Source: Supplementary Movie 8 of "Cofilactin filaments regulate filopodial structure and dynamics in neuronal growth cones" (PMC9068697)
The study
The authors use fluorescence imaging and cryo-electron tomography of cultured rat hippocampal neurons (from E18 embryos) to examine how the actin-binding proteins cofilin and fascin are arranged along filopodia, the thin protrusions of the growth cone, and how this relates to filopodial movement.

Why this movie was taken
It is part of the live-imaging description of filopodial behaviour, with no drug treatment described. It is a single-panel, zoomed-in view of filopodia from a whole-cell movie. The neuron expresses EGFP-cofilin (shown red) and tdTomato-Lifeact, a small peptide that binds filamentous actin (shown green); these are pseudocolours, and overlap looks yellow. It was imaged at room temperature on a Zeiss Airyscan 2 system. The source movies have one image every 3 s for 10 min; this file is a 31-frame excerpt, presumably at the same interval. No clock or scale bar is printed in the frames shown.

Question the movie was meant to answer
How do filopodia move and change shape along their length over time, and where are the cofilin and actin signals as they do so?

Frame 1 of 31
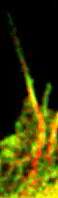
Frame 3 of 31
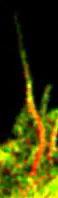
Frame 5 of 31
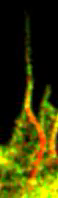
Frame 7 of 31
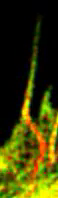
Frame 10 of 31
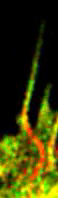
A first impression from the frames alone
The long filopodium swings about a nearly fixed point on its free shaft, like a lever on a fulcrum. Seen: the tip sweeps toward the short neighbour while the elbow moves the opposite way. A point roughly a fifth of the way out along the exposed shaft hardly moves sideways, and it stays near that lateral position after the swing stops. The shaft is also carried rearward, so bundle material probably slides past this point. The notes describe pivoting at the base and do not mention this node. Inference: a local adhesion or membrane constraint may act as a fulcrum, so that sideways displacement of the soft, cofilin-rich root becomes a larger swing of the stiff outer bundle. A free rod pushed sideways at one end through viscous fluid should instead turn about a point well past its middle. A torque applied at the root remains an alternative.

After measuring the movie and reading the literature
A nerve-cell filopodium see-saws about one spot
In one nerve cell, one long thin protrusion swings like a see-saw about a point on its bare shaft that hardly moves sideways; what holds that point was not imaged.

No adhesion marker, contact image or release experiment exists here, so what holds the node is untested. What is seen comes from one filopodium in one cell.

That observation holds. In frames 1-13 the filopodium swings about 30 degrees: its outer part moves right while its proximal part moves left. Between them is a place that hardly moves sideways. Lines fitted to the shaft beyond it converge at row 88 with a 0.38-pixel miss, and remain consistent over 31 frames. Axially it is less certain, rows 81-94 depending on window and period.

The node starts just beyond the elbow and veil edge. Both then retreat, leaving it on bare shaft, and its fractional distance from the elbow rises from about 0.2 to 0.35. Actin patches seem to slide rearward past it, but correlation support is weak.

In the whole-cell movie the soma is nearly stationary, excluding drift. The same swing gives the same compact centre. A later opposite swing pivots within 1 pixel laterally but about 7 axially; an intermediate window differs by 11. Before this episode the base translates and no such node exists.

Generality is not supported. Neither Movie 7 nor Movie 9 see-saws (0 of 2): in Movie 7 the root sweeps under a still shaft, and in Movie 9 the distal bend centre wanders by nearly 20 rows. Among nine neighbours, three rotated enough to test; one pivots on free shaft, one near its tip, one at the veil edge.

A local constraint fixed to the dish is the likeliest reading, about even odds, with weak adhesion its simplest form. The chief rival is force plus torque supplied at the base, which can place a centre anywhere and fits the axial wander. A simple sideways push should pivot much further out.

The paper shows this swing in Fig. 6e and says the tip drags the base. Root and tip move oppositely, and slope near the node turns before the mid shaft, which fits that poorly. Yet the outermost slope also leads the mid shaft, and transport of a bent shaft could mimic proximal lead. The drive is unsettled. The paper's hinge-point is a compositional feature, not a place fixed on the dish.

The nearest opened precedent is fibroblast filopodia with shaft adhesions and mobile distal parts. What remains new is a measured fulcrum with opposite root motion in one growth-cone filopodium. The most relevant growth-cone adhesion paper could not be opened.

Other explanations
1. Shaft driven at its base by force plus torque, no fulcrum: 0.3. For: both together can place the centre anywhere, and the axial centre does wander. Against: pure sideways end force would put it two-thirds out and pure torque at mid-length (standard slender-rod result, not simulated here), whereas it was at 0.17-0.37; the same lateral position recurs in a reverse swing.
2. Ordinary pivot at base or veil edge: 0.12 as a full account. For: veil edge close at frame 1 and in the later parent-movie swing (veil 83-85, pivot 80). Against: veil and elbow withdraw while the centre stays.
3. Tip moved from outside, the paper's account: 0.08. For: outermost slope slightly leads mid shaft. Against: root moves opposite to the tip and the slope near the node turns first. A tip drive about a fulcrum remains possible, so the direction of drive is unsettled.
4. Drift, registration or tracing error: below 0.02.
5. Out-of-plane rotation as a contribution: cannot be tested in a single plane.

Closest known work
Nearest opened: PMC4167701 (passages). Fibroblast filopodia have integrin shaft adhesions, and non-adherent distal sections bend or move laterally without altering the proximal adhesions. Same: a mobile outer part beyond an adherent shaft site. Left as new: a measured centre of rotation on a growth-cone filopodium, with opposite root motion.
PMC9068697 (source, opened): same filopodium; hinge-point and tip-drags-base account, no fixed node.
PMC8960877 (opened, passages): filopodia sweep about the cellular base and rotate by shaft twist; pivot at base.
PMC7296148 (opened, passages): lateral bundle drift driven by retrograde flow; no fulcrum.
PMC6758076 (Steketee and Tosney 2002): could not be opened; known by title from a reference list, an untested close precedent.
PMC5736583: search result only.

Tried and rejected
Single-step centres of rotation: unusable at small angles. Unrotated template matching to find the filopodium in Movie 6: wrong matches; found by eye, rotated. Cross-correlation flow speed: weak and inconsistent. Lag code in a check returned nan; redone in a check, where fixed-row timing is confounded by the travelling wave, so local slopes were used. A check failed (missing module); a check stopped on memory after Movies 7 and 9. An earlier draft called Movie 9's bend point steady; its centre wanders, so that claim is withdrawn. No microns given: the 5 µm bars in Fig. 6a and 6b look inconsistent by eye.

